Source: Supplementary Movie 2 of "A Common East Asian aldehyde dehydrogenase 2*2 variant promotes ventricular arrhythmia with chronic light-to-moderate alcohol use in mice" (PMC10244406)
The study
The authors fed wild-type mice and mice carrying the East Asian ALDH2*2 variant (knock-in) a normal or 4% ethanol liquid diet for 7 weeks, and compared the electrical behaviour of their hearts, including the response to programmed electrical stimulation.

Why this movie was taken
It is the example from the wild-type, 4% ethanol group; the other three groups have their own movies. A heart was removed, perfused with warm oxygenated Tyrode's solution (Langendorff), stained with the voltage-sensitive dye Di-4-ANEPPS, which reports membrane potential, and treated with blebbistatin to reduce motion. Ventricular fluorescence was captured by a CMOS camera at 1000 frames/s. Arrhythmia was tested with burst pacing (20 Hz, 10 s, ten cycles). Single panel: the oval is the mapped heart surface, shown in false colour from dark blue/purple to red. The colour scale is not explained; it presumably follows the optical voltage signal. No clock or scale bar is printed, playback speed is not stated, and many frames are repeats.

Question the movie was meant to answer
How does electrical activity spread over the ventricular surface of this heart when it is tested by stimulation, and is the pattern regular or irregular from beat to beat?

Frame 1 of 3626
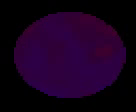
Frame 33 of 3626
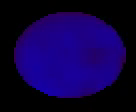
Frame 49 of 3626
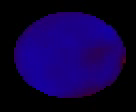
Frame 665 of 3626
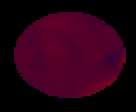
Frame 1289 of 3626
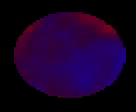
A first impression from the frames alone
The latest-recovering myocardium sits next to the earliest-firing patch. The notes treat early onset and late recovery separately, but the two regions are neighbours. In sampled frames 829-1347 the upper side margin is still high while most of the sheet is low. By frame 1347 the nearby interior patch is also slightly above its surroundings. If both signals are voltage, some tissue beside the patch is still depolarised late in the cycle, when the next beat is prepared. Early meeting late is expected of a re-entrant circuit with a hidden wall segment. It is also expected if current from long-action-potential cells depolarises recovered neighbours. Both are inferences. A paced or focal beat beside a region with a high dye baseline would look similar, and no bridging wave is visible.

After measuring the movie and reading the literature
Late-recovering edge rests before next beat's upstroke
In this one mouse heart the slowest-recovering edge lies near the patch that brightens first, but in all 68 measured beats the edge had largely recovered before the patch's main rise, although a faint early rise of the patch often overlapped the end of that recovery.

Untested first: this movie has no stimulus record, no depth information and no extrastimuli, so it cannot show what starts each beat. What can be checked is whether tissue slow to recover is still depolarised when the nearby earliest patch fires.

The geography holds in this one heart. Folding 69 beats shows an upper-right margin that reaches 80% recovery about 30 frames after the beat, against 18 for the sheet, and a patch about 20 pixels away that leads the interior into the next beat. The nearness is ordinary: 45% of the mapped surface is as close. In two normal-diet hearts without arrhythmia, earliest and latest pixels were no nearer than chance allows (27% and 36% of the mask as near).

The stated timing does not hold. The stills came about 103.6 frames apart, nearly two cycles, so all seven cited frames from 829 to 1347 show the same moment, 8 to 17 frames after a beat. 'Late in the cycle' was recovery from the beat just past. In consecutive frames the margin clears before the next beat. The margin was 80% recovered before the patch was half-way up in 68 of 68 cycles, also when the outer rim was excluded, and sat at 3% of its range shortly before the beat. Delaying the margin artificially made the test report overlap, so it can see one.

One result goes the other way. The patch makes a faint first rise, then stalls. Its first 10-20% begins before the margin is 80% recovered in 37 to 48 of 68 cycles. A weak influence across the border is therefore not excluded. Yet the steeper ramp starts when the margin is at its lowest, and margin brightness does not predict the patch's next pre-beat level.

Visible re-entry should leave some surface always active. The paper's re-entrant heart never falls below 16% of pixels above half range; here 35% of frames have under 5%. A deep circuit remains possible.

The margin is partly suspect. Opposite rims move in opposition and the bottom rim dips below rest; I infer residual motion, which distorts recovery more than upstroke. Against this, the late signal reaches about 10 pixels inward.

The paper does not report the adjacency. The nearest published case, in pig ventricle, has late tissue still depolarised at the trigger, which fails here for the main rise. Best reading: strobed stills of a heart with regional recovery differences and rim motion.

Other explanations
Hidden re-entrant circuit (about 7%). Against: 35% of frames have under 5% of mapped pixels above half range; in movie 1, the paper's re-entry example, 0% do and the minimum is 16%. No bridging wave on the margin-patch path. For: the early patch shelf; a deep or unseen circuit is not excluded.

Current from the late margin helping to start the patch (about 10%). For: faint patch rise during the margin tail in 37-48 of 68 cycles; steep recovery difference between the two. Against: the shelf stalls while the margin finishes, the ramp comes when the margin is lowest; margin late level does not predict the next pre-beat patch level (rho -0.20, p 0.10, n 68).

Focal, paced or breakthrough origin near the patch (perhaps 60%; compatible with the best reading). For: surface quiet between beats, slow foot at one site. Untested: pacing. The 49-50-frame floor would match 20 Hz only if one frame were 1 ms, and the source gives conflicting rates.

Entirely motion or display (about 10%). For: opposite rims, overshoot; the patch has low amplitude and shares a second hump with the sheet. Against: inward depth.

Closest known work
Nearest, opened: PMC12048301. Pig right ventricle with local pinacidil; triggers of fibrillation arise at the border of short and long action potentials, and in two example traces the neighbouring long-APD area is not yet repolarised. Same: early site beside later-recovering tissue. Differs: here the late tissue is at least 80% recovered before the main rise. Left as new: nothing established, only an untested low-level overlap.
PMC10952556, opened: motion distorts baseline and repolarisation, upstrokes little; supports the rim caution.
PMC7105818, abstract opening only: index combining activation and repolarisation times to find VT origin in patients.
PMC10244406, source, opened: not reported.

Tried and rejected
The first gap test used one fixed pair of levels (0 of 68 overlaps); varying the levels showed that low patch thresholds give overlap in many cycles, so the earlier flat statement was narrowed. Cycle-length test: margin recovery and patch rise lengthen with the interval (rho 0.61, 0.86), but so does sheet recovery (0.53), and movie 3 has jittered intervals too (288-315), so uneven frame repeats could explain it; not used. A margin probe outside the mask was replaced in a check. Very early bottom-rim activation was set aside as motion-contaminated. Millisecond comparison between movies was abandoned. Only every seventh frame was available.

